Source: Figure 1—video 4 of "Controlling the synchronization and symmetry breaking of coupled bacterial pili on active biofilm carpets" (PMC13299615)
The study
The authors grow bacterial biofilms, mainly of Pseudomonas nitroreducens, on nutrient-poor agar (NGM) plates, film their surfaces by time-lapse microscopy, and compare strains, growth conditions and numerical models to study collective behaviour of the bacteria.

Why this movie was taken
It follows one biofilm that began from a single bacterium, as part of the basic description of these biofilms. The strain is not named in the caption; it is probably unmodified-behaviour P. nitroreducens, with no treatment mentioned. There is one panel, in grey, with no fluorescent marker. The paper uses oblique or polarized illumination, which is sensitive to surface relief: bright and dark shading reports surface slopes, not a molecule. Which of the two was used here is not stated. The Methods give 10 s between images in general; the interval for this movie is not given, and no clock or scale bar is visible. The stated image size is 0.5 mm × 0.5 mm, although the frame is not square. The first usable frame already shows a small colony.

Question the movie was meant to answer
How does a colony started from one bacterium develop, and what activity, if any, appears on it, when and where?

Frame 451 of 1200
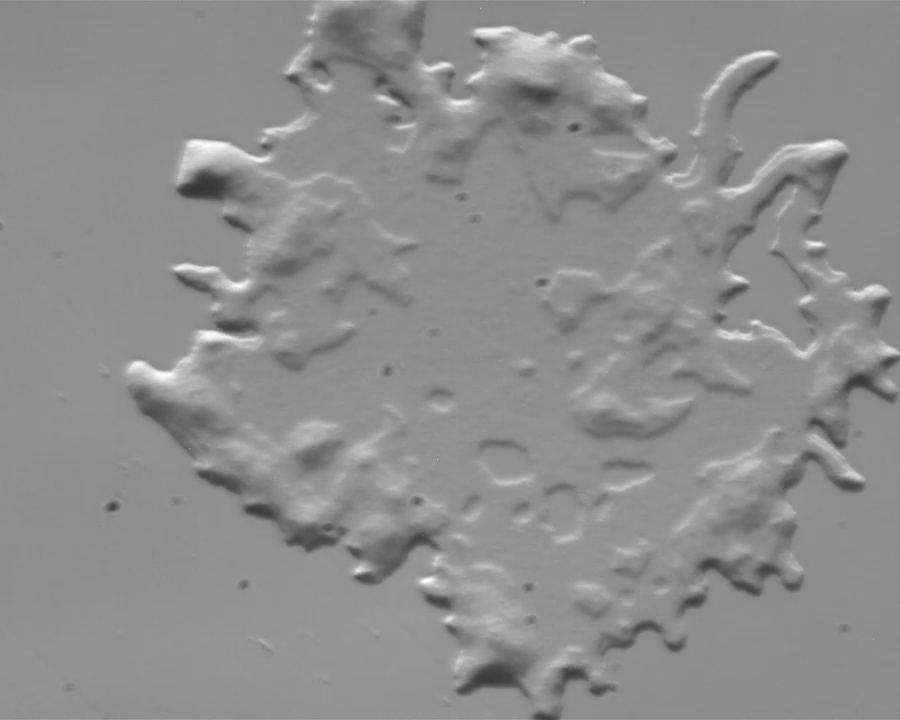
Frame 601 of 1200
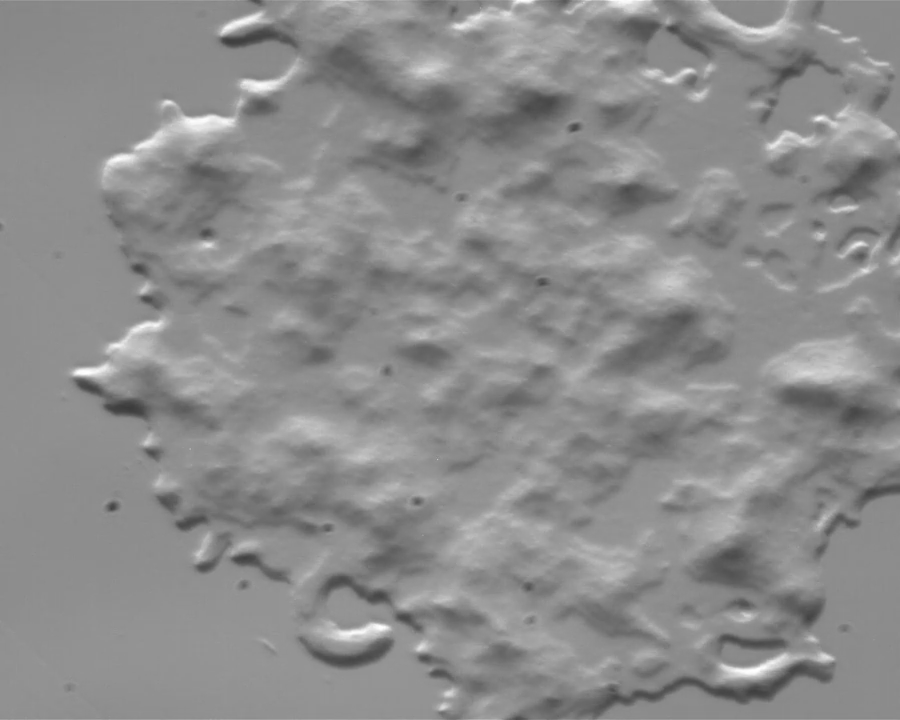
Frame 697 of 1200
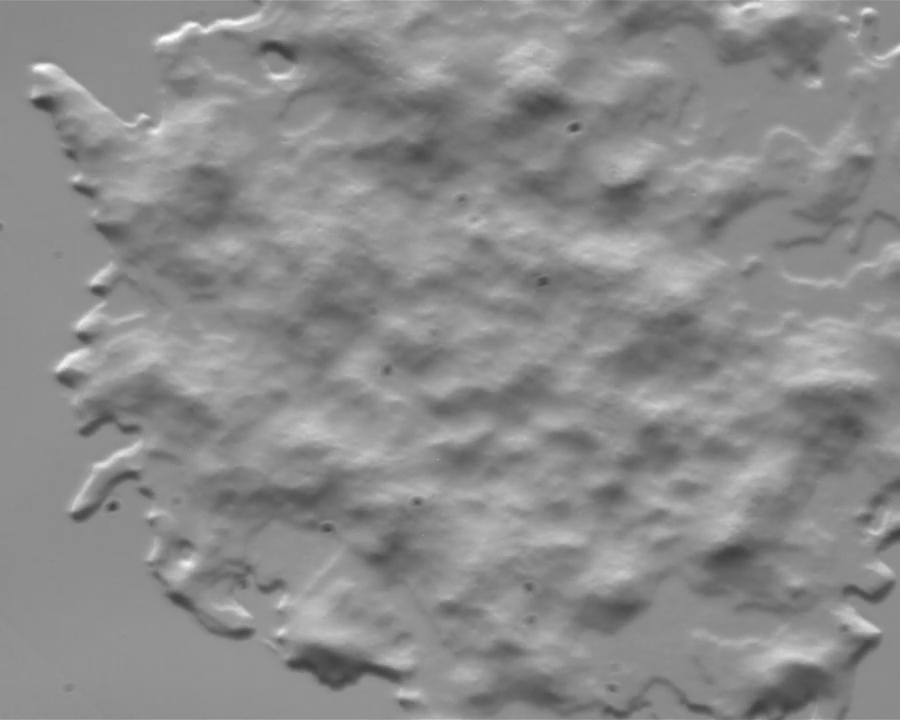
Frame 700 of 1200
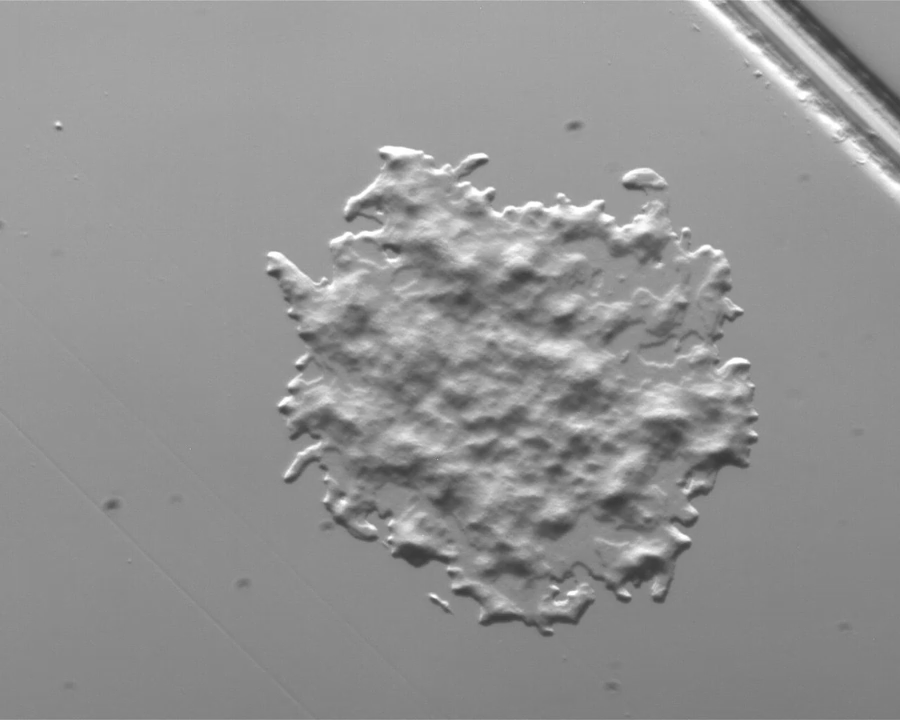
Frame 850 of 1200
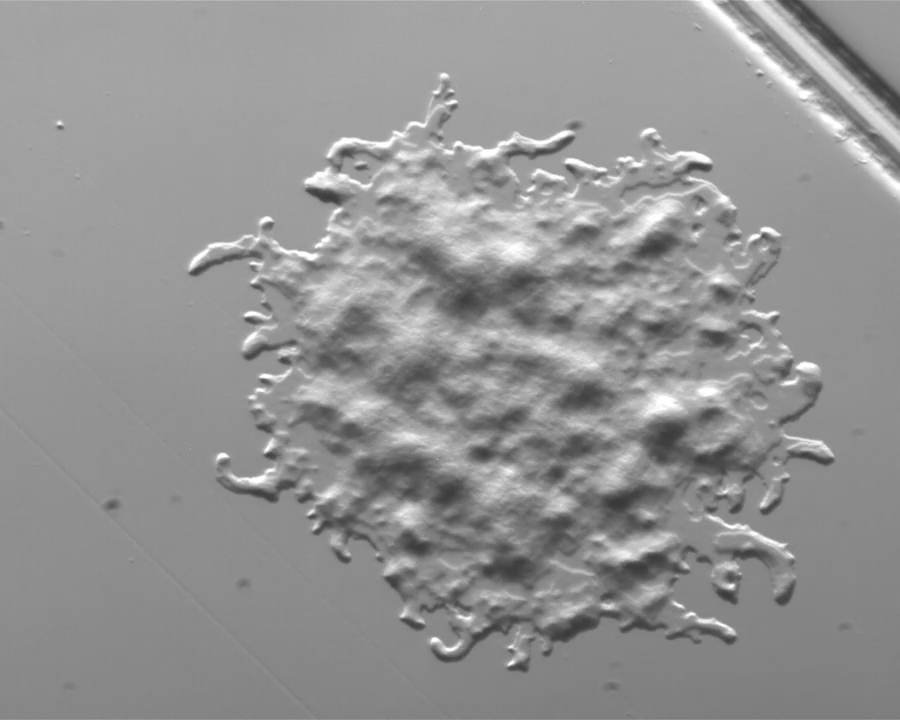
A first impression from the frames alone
The relief becomes pinned at about the time pulsing starts. Seen: between 451, 479, 514 and 548 the central relief is replaced almost entirely from view to view. From about 582 the same hollows and mounds stay recognisable in the same places through 601, 616, 650, 685 and 697. The notes place the first pulsing patches at about 540, within this change. Inference: the biofilm may pass from a flowing or rapidly restacking layer to a cohesive, elastic one, and rhythmic motion that returns to its starting place may need such anchoring. Thickness alone could instead drive both changes.

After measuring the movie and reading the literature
Biofilm surface settles, then mostly begins to pulse
In one growing bacterial colony the constantly reshaping surface slowly settled into place, and rhythmic pulsing was mostly detected later, in places that had already largely settled.

Three tests this idea needs could not be run: no stiffness or thickness is measured, no matrix-poor strain is filmed through onset, and no other movie opened covers onset. What follows is order in time in one colony, not cause.

A young colony is restless. Until about frame 450 its central relief correlates with itself 20 frames later by only 0.3-0.4. This memory then lengthens steadily: 0.63 at 541, 0.83 at 601, 0.90 at 641, and 0.97 or more after the zoom-out. The first reader saw something real, but it is slow settling, not a switch. In three of four boxes absolute slow change falls too (centre 313 to 71); in the upper box it does not (152 to 175).

Pulsing is detected late: in none of 45 central tiles from 281 to 501, about 2 at 521-561 while relief was still turning over, 10 at 641, and 20 of 22 after 700. Most injected pulses of realistic size would have been found earlier; pulses of one grey level would not. A 6-frame codec rhythm lies near the first weak peak, but the peak is patchy, out of phase and grows into travelling waves.

After 700, of 184 tiles with sustained pulsing 182 also pass a correlation of 0.85. Among the 102 where pulsing starts late, about 90% do not pulse before pinning; where both start late the median lag is 80 frames. But the lead depends on the threshold: 40 frames at 0.90, below the window length, and none at 0.95. Eighty-six tiles settle without sustained pulsing, and in video 2 the rim keeps its relief without a visible wave signature. Settling is therefore not sufficient. Nor is it strictly necessary: 181 of 1796 turnover entries carry a peak, one inner tile convincingly, and the least persistent entries carry one in 41% (n=85). Persistence predicts pulsing beyond radius, frame and relief (partial 0.40), but quiet ground makes a rhythm easier to see.

A shared clock of age, thickness or nutrients could drive both; I give that even odds.

The paper already states the core idea: flowing edge, constrained and elastic centre, gradual maturation between them, and firing first in dense regions. It also says that a strong biofilm former does not oscillate. Figure 1, its supplement 3, the Figure 5 file and author image 1 show no persistence curve. The nearest other paper opened describes glassy slowing of crowded E. coli without this rhythm. What remains is a modest measurement of the authors' own claim.

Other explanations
1. Common maturation clock (age, density, thickness, nutrients) drives both, without causal anchoring: about 50% and compatible with the description above; not separable here. For: both track radius (prominence rho -0.55, C20 rho -0.59). Against a pure radius or relief clock: partial 0.40. Slope shading is not height.
2. Pulsing exists earlier but weak or masked: about 20%. Most pulses of 3 grey levels would have been seen, pulses of 1 level would not.
3. Pulsing itself locks the relief: about 5%; pinning usually first at 0.80-0.90, but not at 0.95.
4. Persistence rises only because static relief grows: unlikely in three boxes, where absolute slow power falls; not excluded in the upper box.
5. Codec, splice or drift: under 5%; drift was not independently measured, but could lower persistence, not create it.
6. Growth slowing (caption: firing after growth cessation): possible within rival 1, though the edge still advances while the centre pulses.

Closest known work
Nearest is the source itself, PMC13299615 (opened): same transition, stated qualitatively and by place. Left as new: only the time course and per-tile order in one colony, and the pinned-but-silent tiles. PMC11238424, Emergence of bacterial glass (opened, passages around the abstract only): dense motile E. coli slow in two steps to a caged glassy state as density rises; same kind of slowing, no pulsing or pili rhythm in the passages read. PMC6491038, theory of swarms and films (not opened, abstract opening in search only). Liu et al 2024a (pili-driven spiral waves, P. aeruginosa) and Xu et al 2023 are cited by the source but were not returned by my searches and not read; they may already report an onset order.

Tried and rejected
Optics specks as a drift check: rejected, they stay fixed through the zoom. The weak pre-697 peak alone as proof of rhythm: unsafe because of the 0.167 codec period. Relief strength as the driver: weak (rho 0.07). A sharp switch at 540 or 582: rejected. Calling the 181 of 1796 turnover entries with a peak false positives: withdrawn; the un-injected 10% rate is the same data, not an independent control. Most lie far out (median radius 302 px; band power about 7 beyond 220 px, against 77-194 within 140 px), so weak real pulsing or moving fingers are both possible; the 5 entries within 160 px are one tile with band power 37 that does look like pulsing during turnover. Calling the 200-260 px ring 'mostly silent': too strong; 23-51% of its tiles have a peak.

